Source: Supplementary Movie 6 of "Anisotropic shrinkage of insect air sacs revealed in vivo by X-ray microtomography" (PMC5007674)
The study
The authors use fast synchrotron X-ray phase contrast microtomography (14 keV) to follow the three-dimensional structure of the air-filled respiratory system in one live, mature bell cricket (Meloimorpha japonica), held in a ventilated plastic container at normal oxygen and room temperature. Air sacs are flexible, enlarged tracheae thought to act as bellows; earlier X-ray work mostly inferred their behaviour from two-dimensional projections.

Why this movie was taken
It shows the air sac alone, extracted by seeded region growing from the rest of the tracheal system, so that it can be examined separately. It is a single-panel surface rendering; the purple is a display colour, not a marker, and shading comes from the rendering. One volume was acquired every 0.5 s (150 volumes, 0 to 75 s); 1 s of movie is 2.5 s of real time, so each volume spans several movie frames. No clock or scale bar is visible in the frames supplied. The orientation of the view is not stated.

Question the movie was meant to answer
How does the shape of the air sac change over time during respiration, and how do its different parts behave?

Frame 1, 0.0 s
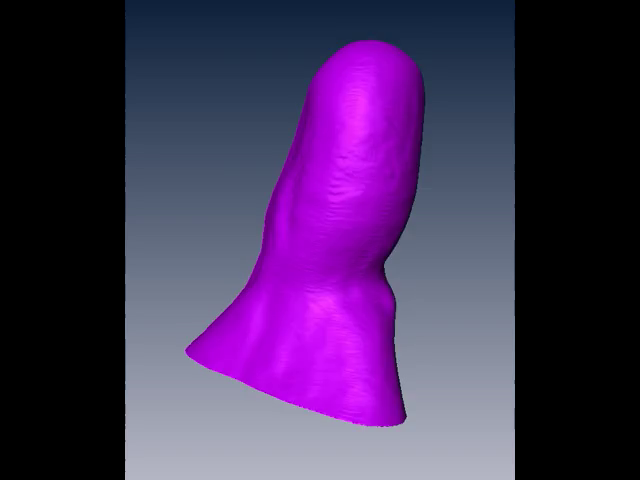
The air sac of this cricket is an enlarged, compressible stretch of trachea: a single-layered epithelium lining its air space with thin cuticle. In insect air sacs generally, the spiral thickenings (taenidia) that keep ordinary tracheae open are reduced or irregular, so the wall can fold. The sac has no muscle of its own to pump with. Typically, abdominal muscles compress the body and raise haemolymph pressure, squeezing the sac and driving air through tracheae and open spiracles; as they relax, elastic recoil of the body wall lets it refill. Spiracle valves decide whether pressure moves air out or merely shifts it internally. The movie asks whether this bellows deforms as one unit or region by region.

Here the sac appears well filled: its domed, finger-like lobe is rounded and taut-looking, with no collapsed face. It narrows at a waist, sharply indented on one side, then widens into a flared region with shallow lengthwise furrows and a small bulge beside the waist. Neighbouring organs or local wall stiffness probably shape the waist, and the furrows may mark where the wall folds. The flare's straight, sharp edge is probably a cut through the sac by the imaged volume, not its anatomical end. One frame cannot fix the respiratory phase.

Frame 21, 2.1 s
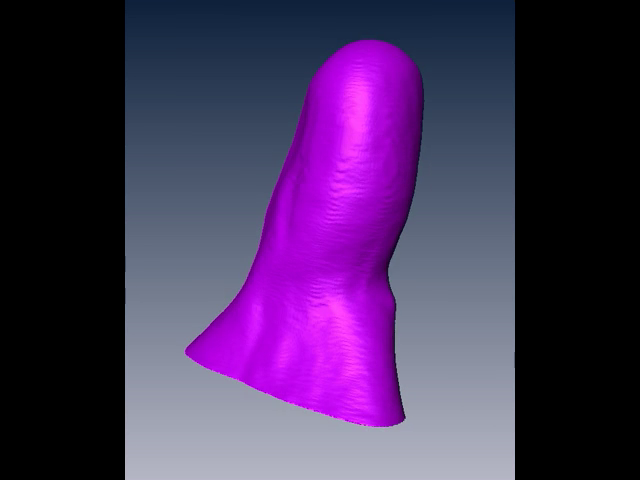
The sac is deforming locally, not inflating or emptying as a whole. The waist has begun to open by 1.0 s and continues to 2.1 s: its sharp indentation becomes a shallower, rounder curve slightly nearer the flare, and the neck widens by about 3–4%. Cross-sections of the same scan show the waist already widening by 0.4 s. The lobe just above the waist narrows very slightly, while the small bulge beside the waist becomes less distinct. The domed tip and the outer limits of the flare barely move, which argues against a simple shift or rotation of the animal.

The waist is therefore a compliant region, not a fixed stiff ring. Probably a muscle or organ pressing there has eased or shifted, letting internal air pressure push the thin wall out. Some air may pass from the lower lobe into the neck, but net volume, and so inspiration or expiration, cannot be judged from this one view.

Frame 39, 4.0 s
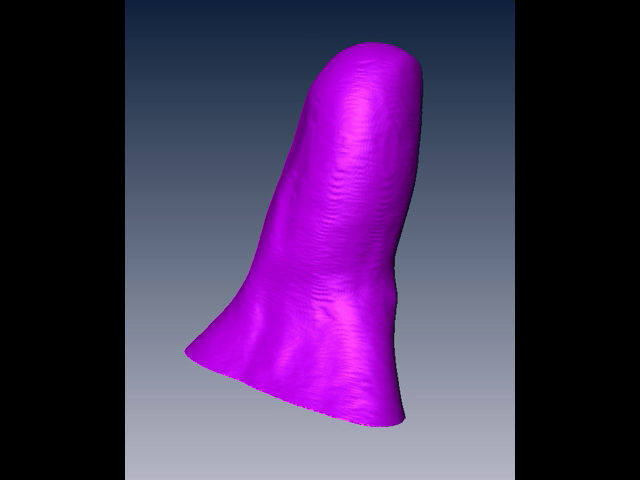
The sac is being squeezed along its lobe while its neck is forced open, in a brief stroke that reaches the dome last. At 2.5 s the waist indentation broadens and its upper edge steps up the lobe flank. By 3.0 s the lower lobe has narrowed on both flanks, by about 6%, with a second, shallow dent farther along and the dome slightly drawn in. The neck has meanwhile widened by about 7% and the flare a little. By 3.7 s the lower lobe is rebounding and the dome itself is skewed, with a slanting ridge. At 4.0 s the ridge has softened, but the dome stays lopsided and the neck wide.

The pressing load therefore shifts rather than simply eases. The lobe loses width as the neck and flare gain it, so some air is probably pushed from lobe to neck, though net volume remains unknown. A muscle-driven pulse of body-wall or haemolymph pressure is likely; a neighbouring organ sliding past, perhaps by gut peristalsis, could look similar. In a carabid beetle, tracheal collapse and reinflation together take 1.0 s (PMC1831761), a comparable speed. The small bulge persists.

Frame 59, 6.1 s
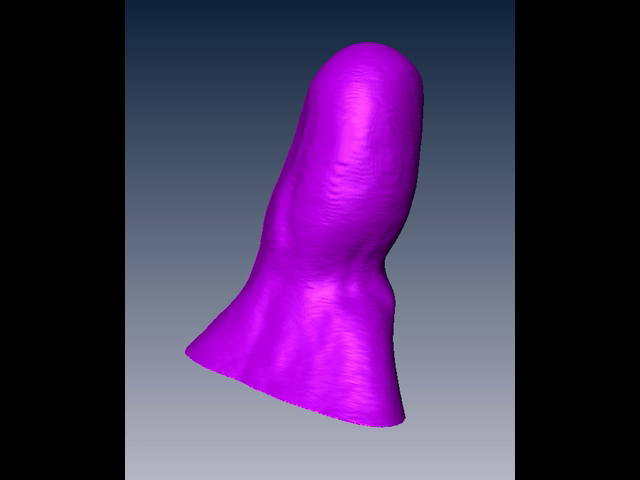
The sac is constricting again at its waist while the dome recovers, so the deformation looks recurrent rather than a one-way change. By 4.7 s the lopsided dome has largely rebounded to a rounded shape. The waist then tightens, most rapidly up to 5.3 s and slightly more by 6.1 s, beside the persistent small bulge. Short lengthwise creases form in its wall, as expected when a thin, compliant lining gives way under outside load. The opposite flank also draws in a little, while the lobe just above the waist rounds out on the indented side.

Opposite changes in adjacent regions suggest that squeezing the neck pushes some air into the lobe, though net volume is still unknown. The near-fixed flare again argues against whole-body movement. The return of the pinch beside the same bulge weakens my idea of an organ simply sliding past: a fixed neighbour pressing rhythmically, perhaps driven by abdominal pumping, fits better, though a repeating gut wave remains possible.

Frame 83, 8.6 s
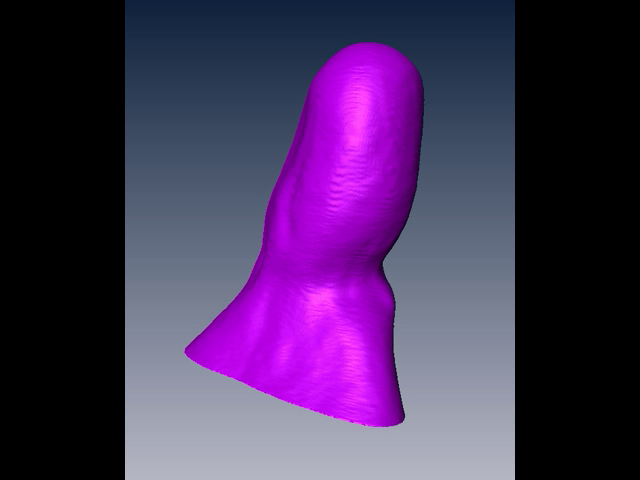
The sac's waist passes through its narrowest point and begins to reopen, so this is the bottom of a smooth squeeze and not a settled shape. The neck narrows by a further 2–3% until about 7.5 s, then is slightly wider again at 8.6 s. The opposite flank draws in a little, showing a small kink by about 7.8 s, so the narrowing acts from both sides. The short lengthwise creases smooth out late, as the squeeze starts to ease, leaving a broad furrow across the neck. The dome stays rounded and the flare nearly still.

In cross-sections of the same scan, the waist's area at 7.5 s is about 17% below its value at 3.5 s, and a small trachea beside the moving wall shifts inward with it. Neighbouring tissue therefore probably presses the waist in. Suction inside the sac is less likely, because it should also shrink the lobe, which stays full. This slow, rounded time course differs from the abrupt stroke at 2.5–4 s, so the two may have separate drivers; one example of each cannot prove it.

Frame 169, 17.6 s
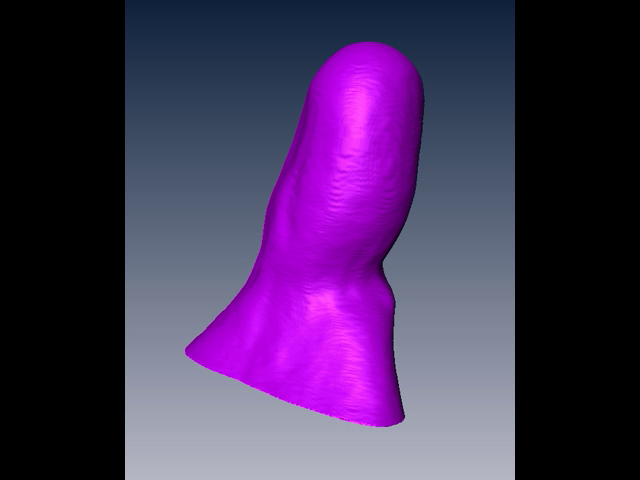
The sac's waist opens and closes again, and as the closing begins a second abrupt stroke squeezes the lobe. The neck reopens by about 10 s and stays wide and shallowly indented until about 13.4 s. At about 14 s the flank steps inward just above the waist; the lower lobe narrows on both flanks by about 3% for roughly a second, while the flare widens slightly. Short creases cross the neck by 14.6 s. The neck then closes, reaching its narrowest near 16.3 s with the lobe above it rounded out. At 17.6 s the creases have smoothed, the neck is starting to reopen and the sac almost matches its form at 8.6 s.

The wall is therefore repeatedly and reversibly reshaped, and the neck furrow is not one permanent fold. The dome is not skewed this time, so the stroke reaches less far than the first. The pinches bottom out 8–9 s apart but the strokes begin about 11.5 s apart, a first hint of two rhythms. Body-wall or haemolymph pressure probably drives the stroke and a neighbouring organ the pinch. Net volume and airflow remain unmeasured.

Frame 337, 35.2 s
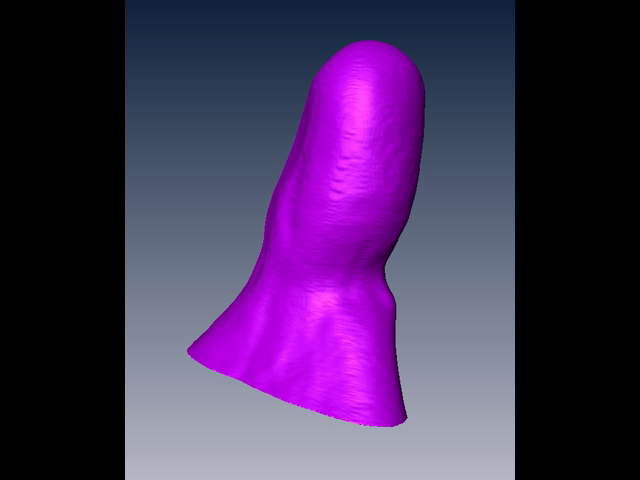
The air sac runs through two more pinches, and a stroke of the lobe cuts into the first; nothing suggests progressive collapse or inflation. The neck is wide from about 19 to 22 s and narrowest near 24.2 s. From 24.5 s the flank steps inward above the waist, and by 25.0 s the lower lobe has narrowed on both flanks by about 5% while the neck springs partly open. The dome is drawn in, then skewed with a slanting ridge at 25.7 s, and is nearly rounded again by 26.3 s. The neck opens gradually from 26.8 s, stays wide around 29–31 s, then tightens within about 2–3 s as creases appear and the opposite flank kinks inward. By 35.2 s the creases have faded and the pinch is easing, close to the form at 17.6 s.

The dome again distorts just after the lobe is squeezed, as at 2.5–4 s, so the load probably passes toward the dome. This stroke falls inside a pinch, whereas the one at 14 s fell as the neck began to close. Together with pinches 8–10 s apart and strokes about 11 s apart, that argues for two drivers: probably body-wall or haemolymph pressure for the stroke and a rhythmic neighbour, such as the gut, for the pinch.

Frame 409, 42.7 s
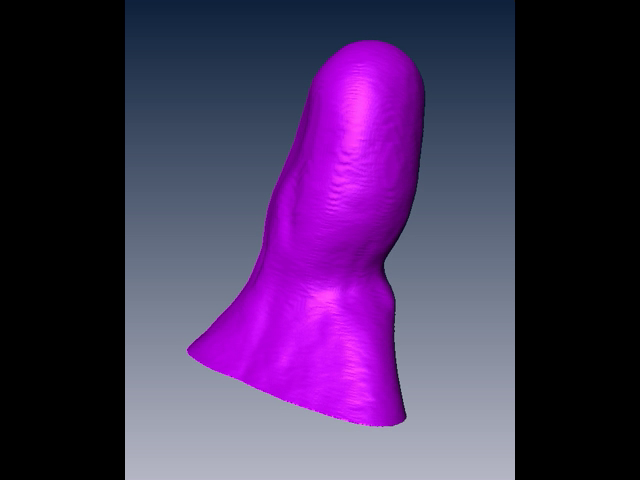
A stroke of the lobe cuts a pinch short, and a fresh pinch then forms after a pause, leaving the sac at 42.7 s close to its form at 35.2 s. From 35.5 s the indentation broadens and steps up the lobe flank. By 36.3 s the lower lobe has narrowed on both flanks by about 5%, the bulge beside the waist nearly flattens, and the neck has gone from pinched to wide in about 1 s. The flank is smoother by 37.1 s, but the neck stays wide until about 38.8 s. It then closes within about 1.5 s, with creases, and is deeply pinched from 40.5 to about 42 s; by 42.7 s the creases have faded and the pinch is starting to ease. The dome hardly changes.

The wide pause shows that the returning pinch is not simply recoil from the stroke. It bottoms out about 8 s after the interrupted one, so the stroke overrides the pinch without clearly resetting its timing. A brief pulse of body-wall or haemolymph pressure, forcing air from the lobe toward the neck, probably makes the stroke, and a slower rhythmic neighbour the pinch. Airflow remains unmeasured.

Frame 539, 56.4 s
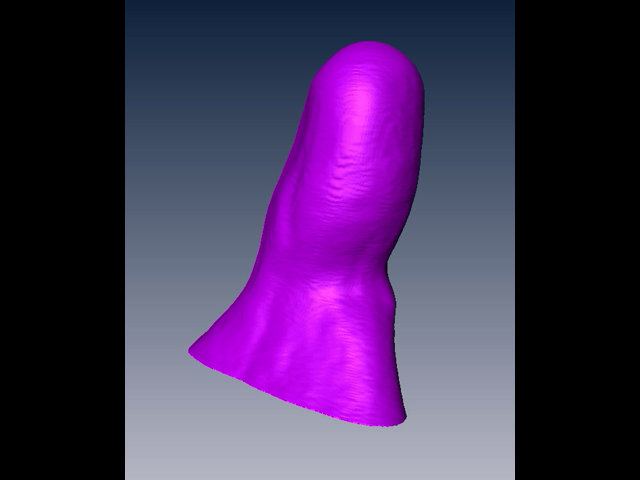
The sac reopens, takes another stroke of the lobe and then a fresh pinch, with no lasting change in fullness: at 56.4 s the lobe is about as rounded as at 42.7 s, though the neck is clearly wider and only beginning to close. The neck widens gradually to about 46 s. From 46.5 s a dent steps up the flank, and by 47.1 s the lower lobe has narrowed on both flanks by about 4–5% with the neck wide open. At 48.0 s the lobe has refilled, the dome is mildly lopsided with a broad slanted face, and the neck is creased and already narrowing. By 49.0 s the dome is rounded and the pinch deep, with the lower lobe rounded out. The creases smooth by 51.1 s, then the neck widens gradually until about 55 s.

The dome skew again follows the lobe squeeze, so it is probably the tail of the stroke, not the start of the pinch. Here the pinch comes directly after the stroke, whereas near 25 and 36 s the stroke fell inside a pinch. One fixed cycle cannot give both orders, so a fast, probably muscle-driven load and a slower squeeze from a neighbour seem superimposed. Airflow remains unmeasured.

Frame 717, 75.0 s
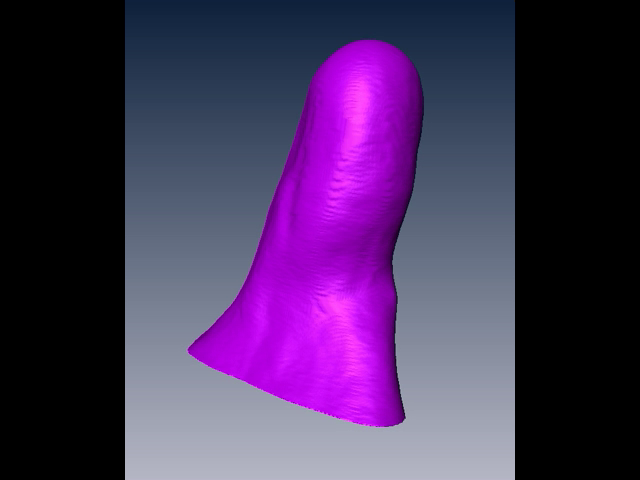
The air sac makes two more pinches and two more strokes, and the movie ends in the last stroke with the neck open and the lower lobe flattened. The neck closes to a deep pinch by about 58 s. From 60.5 s a dent steps up the flank, and by 61.2 s the lower lobe has narrowed on both flanks by about 6%, the dome is slightly drawn in and the neck has sprung wide open. The neck then stays wide, and the lobe refills gradually, until about 66 s. Creases mark the next closing at 66.6 s, and the neck is narrowest near 68.7 s as the lower lobe rounds out. The creases fade by 70.8 s and the neck widens through 72.9 s. From 73.6 s another stepped dent climbs the flank, and by 75.0 s it has smoothed into a long, shallow hollow.

The first stroke cuts off a pinch but the second arrives with the neck already open. The pinches are now about 10 s apart and the strokes 13–14 s, so their relative timing keeps drifting. A fast, probably muscle-driven load on the lobe and a slower squeeze of the waist by neighbouring tissue explain this better than one cycle. Net airflow, respiratory phase and the source of each force remain unresolved.

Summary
The cricket's air sac is a thin-walled, compressible trachea with no pumping muscle of its own, so outside forces must reshape it. The full sequence shows two superimposed deformations.

The first is a smooth, almost sinusoidal pinch at the waist, with the lower lobe rounding out slightly in opposition. It is deepest near 7.5, 16, 24, 33.5, 41, 49.5, 58.5 and 68.5 s, and is also present at 0 s. The second is an abrupt stroke beginning near 2.5, 14, 24.5, 35.5, 46.5, 60.5 and 73.6 s. In it the lower lobe narrows by about 3–6% on both flanks, mostly for 1–1.5 s, the neck usually widens, and the dome sometimes skews afterwards (3.7, 25.7, 48.0 s).

Pinches every 8–10 s and strokes every 11–14 s cannot be phases of one fixed cycle. The strokes are probably muscle-driven compression; in a carabid beetle, tracheal collapse and reinflation take a similar 1.0 s (PMC1831761). The pinch could come from a rhythmically active neighbour such as the gut. The sac recovers its form each time, with no progressive collapse or inflation.

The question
The movie answers this largely for shape. The sac changes reversibly and region by region: a slow oscillation at the waist and brief, less frequent pulses in the lobe. The waist is pinched at 0.0, 17.6 and 42.7 s and open at 4.0 and 75.0 s. Cross-sections of the same scan agree: area at the waist swings by roughly 13%, while the lower lobe loses about 2–5% in each stroke. The upper lobe loses about 3–10% in the strokes near 3, 25, 47 and 61 s but little in the others. The flare changes least. Its edge is a cut, since other tracheae in the companion views end in the same plane.

The movie does not establish how these changes relate to breathing: total volume, airflow, spiracle state and body-wall movement are not shown. Air transfer between regions is only inferred, and in this view the lobe's gain during a pinch is less than half of the neck's loss, so lobe filling alone does not account for it.

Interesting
1. The two rhythms appear to run independently. Strokes recur about every 11 s until 47 s, then every 13–14 s, and their phase relative to the pinches drifts. This could mean separate gut and respiratory pacemakers; in locusts, foregut ganglia generate rhythms without sensory input (PMC3429060). I am fairly sure of the timing but unsure of the sources. Longer scans segmenting gut and body wall, with CO2 recorded, would test this.

2. A stroke can override a pinch without clearly resetting it. Near 24.5, 35.5 and 60.5 s a stroke interrupts a pinch, yet the next pinch bottoms out about 8–10 s after the interrupted one, much as after uninterrupted ones. In the cross-sections a small trachea beside the waist moves in and out with the wall, which supports neighbouring tissue pressing on it. I am moderately sure, because three cases are few. Tracking that tissue through the original volumes would settle it.

3. Creases appear as the neck closes and fade about when it starts to reopen, as at 14.6–17.6 and 66.6–70.8 s. The wall may buckle while it is being loaded and smooth out as the load lifts. I am tentative, since motion within a 0.5 s scan could leave ripples. Electron microscopy of taenidia and pressure tests on isolated sacs would check this.

